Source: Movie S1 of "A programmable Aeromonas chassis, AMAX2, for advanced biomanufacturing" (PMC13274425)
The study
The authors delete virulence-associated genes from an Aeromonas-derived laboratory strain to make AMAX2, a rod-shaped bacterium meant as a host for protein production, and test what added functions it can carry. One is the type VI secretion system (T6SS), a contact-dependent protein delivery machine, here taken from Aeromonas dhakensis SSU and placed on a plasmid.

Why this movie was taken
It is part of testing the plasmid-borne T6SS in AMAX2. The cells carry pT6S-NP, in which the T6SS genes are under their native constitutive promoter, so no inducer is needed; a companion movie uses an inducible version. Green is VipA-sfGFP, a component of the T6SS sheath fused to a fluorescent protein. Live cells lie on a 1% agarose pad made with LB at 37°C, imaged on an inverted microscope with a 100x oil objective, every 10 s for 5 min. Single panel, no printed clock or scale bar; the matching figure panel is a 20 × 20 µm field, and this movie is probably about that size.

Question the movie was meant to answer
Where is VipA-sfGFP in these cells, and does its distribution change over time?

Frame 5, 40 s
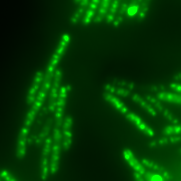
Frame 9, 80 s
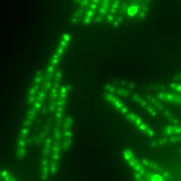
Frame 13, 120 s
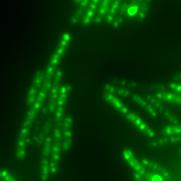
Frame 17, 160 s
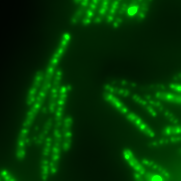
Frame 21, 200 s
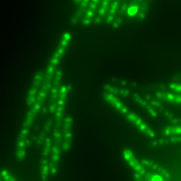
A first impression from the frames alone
A transverse VipA band forms within about 20 s, then shortens over minutes toward one side wall. Seen: two neighbouring foci are replaced by one cell-wide band at 20-40 s. From about 60 s the band retracts slowly and ends as a compact focus on the outer side by 210-300 s, with no jump in brightness. Established: in V. cholerae, sheaths extend in tens of seconds, contract in milliseconds and are dismantled by ClpV in tens of seconds. Assembly here fits that pace, but shrinkage is too slow for contraction and slower than usual ClpV recycling. Inference: the sheath may lose subunits from one end without firing, ClpV may be limiting in this plasmid-borne system, or the structure may be tilting slowly out of the focal plane.

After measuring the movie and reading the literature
Two protein spots merge, then slowly shrink
In one bacterium, two spots of a fluorescent secretion-machine protein come together into a short band across the cell with little gain in light, and over about three and a half minutes the band narrows towards one side wall and dims by roughly 30-40%, for a reason this movie cannot settle.

What cannot be tested comes first. The paper has no z-stack, ClpV label or sheath-dead movie, and this is one structure in one cell, near the resolution limit.

The event itself is real. In a short rod at the edge of the left cluster, two VipA-sfGFP foci become one transverse band, which then narrows towards the outer wall. Drift, bleaching and global focus do not explain it.

"Forms" is misleading. Building a sheath from soluble protein should add light to the structure. The two foci and the later band differ by only 0-15%, depending on method. What changes is geometry: the line joining the ends turns from 55 to 11 degrees in 70 s. Existing material swings or comes together. One rod and two close neighbours cannot be separated at this spacing.

The narrowing is gradual: 7.0 px at 60 s to about 3 px at 230-270 s, with 30-40% of the light lost. I first took the fixed outer end as a sign of loss from the inner end. A synthetic test goes against that: two static spots, with the inner one fading, give almost the same fitted ends, length and light loss. Yet a pure fade keeps the two fitted spots 3.3 px apart, while here they close to 1.7 px and the inner one recovers for a time. Uniform loss from a rod's end should cut light as fast as length; here light falls less. Repositioning with some loss is therefore my choice, at only 45%. Fading and slow disassembly each get 22%.

Two results speak against pure repositioning: the lost light, and a modest link between shortening and dimming among matched foci in this movie (0.41, p 0.04, n = 25; not clear in Movie S2, p 0.16).

It is not a general behaviour. With duplicates removed, the structure ranks 12th of 87 for length loss and 14th of 87 for light loss, though 4th of 87 for steady shortening. The full pattern is met by 1 of 25 matched foci in Movie S1 and 1 of 24 in Movie S2. Movie S2 has more growing than shrinking foci, 13 against 7 of 112.

The paper says only that the movies show expression and assembly; Fig 5 and Fig S4 add stills, blots and killing. The nearest paper, PMC6745524, describes tilting, bending and slow sheaths. PMC5797969 reports that extended sheaths are stable with ClpV present, which counts against loss from an unfired sheath. What remains new is one unexplained example, so I score it low.

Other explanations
1) Slow one-sided disassembly of an already contracted sheath or cluster, about 22%. FOR: inner end moves, light falls, and length and light covary in S1. AGAINST: light per length rises; light loss ranks only 14th of 87; the fixed outer end is not diagnostic; no ClpV marker.
2) Two spots side by side, the inner fading, about 22%. FOR: synthetic fading reproduces the fitted length, ends and light loss; from 60 to 120 s the inner amplitude falls 1007 to 574 while the outer holds at 1025 to 1155. AGAINST: the inner one recovers to 700-910 at 140-200 s and separation falls to 1.7 px, whereas a pure fade keeps 3.3 px. Real residuals (2.2-3.8) exceed the synthetic ones (about 1), so it is not excluded.
3) De novo assembly in 20 s followed by subunit loss from an unfired extended sheath (first reader), about 4%. AGAINST: light rises only 0-15% at 'assembly'; PMC5797969 reports extended sheaths stable in the presence of ClpV.
4) Contraction in unresolved small steps, or another cause, about 6%. A single contraction during shortening is not seen; 4.7 to 3.5 px between 200 and 210 s is the largest late step.
5) Bleaching, drift, global focus or file artefact, about 1%.

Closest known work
Nearest, PMC6745524 (opened): V. cholerae tagA-mutant sheaths tilt, bend and may detach; tssA mutants show mostly dynamic spots; P. aeruginosa H2-T6SS extends over up to 10 min and stays extended at least 5 min. Same: sheath tilting and minute-scale dynamics. Differs: there the tilt comes from continued growth, and no slow one-sided narrowing was found in the passages read. Left as new: only one described example of slow transverse narrowing in the plasmid-borne A. dhakensis system, cause unknown.
PMC5797969 (opened): sheaths often leave their envelope site a few seconds after contraction; extended sheaths stable with ClpV; about half of wild-type sheaths contract within 5 min.
PMC5511345 (opened): distal-end assembly, contraction to about half, ClpV disassembly.
PMC7896307 (opened): full P. putida cycle over about 120 s.
PMC7545191 (opened): same group; foci and aberrant sheaths in mutants and on overexpression.
PMC11893102 (opened): sheath-sfGFP in A. dhakensis SSU at the same 10 s/5 min sampling; no single-sheath shrinkage in passages read.
PMC8668125 (opened): A. dhakensis SSU assembly; no sheath kinetics in passages read.
PMC6657622 (opened): TssK foci disassemble in about 61 s.
PMC3527127 is not in the open collection, so V. cholerae timing rests partly on established knowledge.

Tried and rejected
Single free Gaussian: contaminated by cell body and neighbours; replaced by PSF-fixed fits. Deconvolution failed once and Movie S2 was blank; fixed in a check. Crude tracker (20/16 of 157, 28/25 of 223) merges neighbours. First local-fit census (15/4 of 106, 10/13 of 130) held duplicates, including the index twice, and 8 of its 15 S1 shrinkers started at the 9 px bound; superseded by a check. Its 28 of 59 long starts shortening is partly regression to the mean. I withdraw the fixed outer end as evidence for one-sided loss; in the two-spot fit the outer spot itself drifts, x 68.6 to 70.1. Cell-total light cannot test release to cytoplasm, since the loss is a small share of the cell.

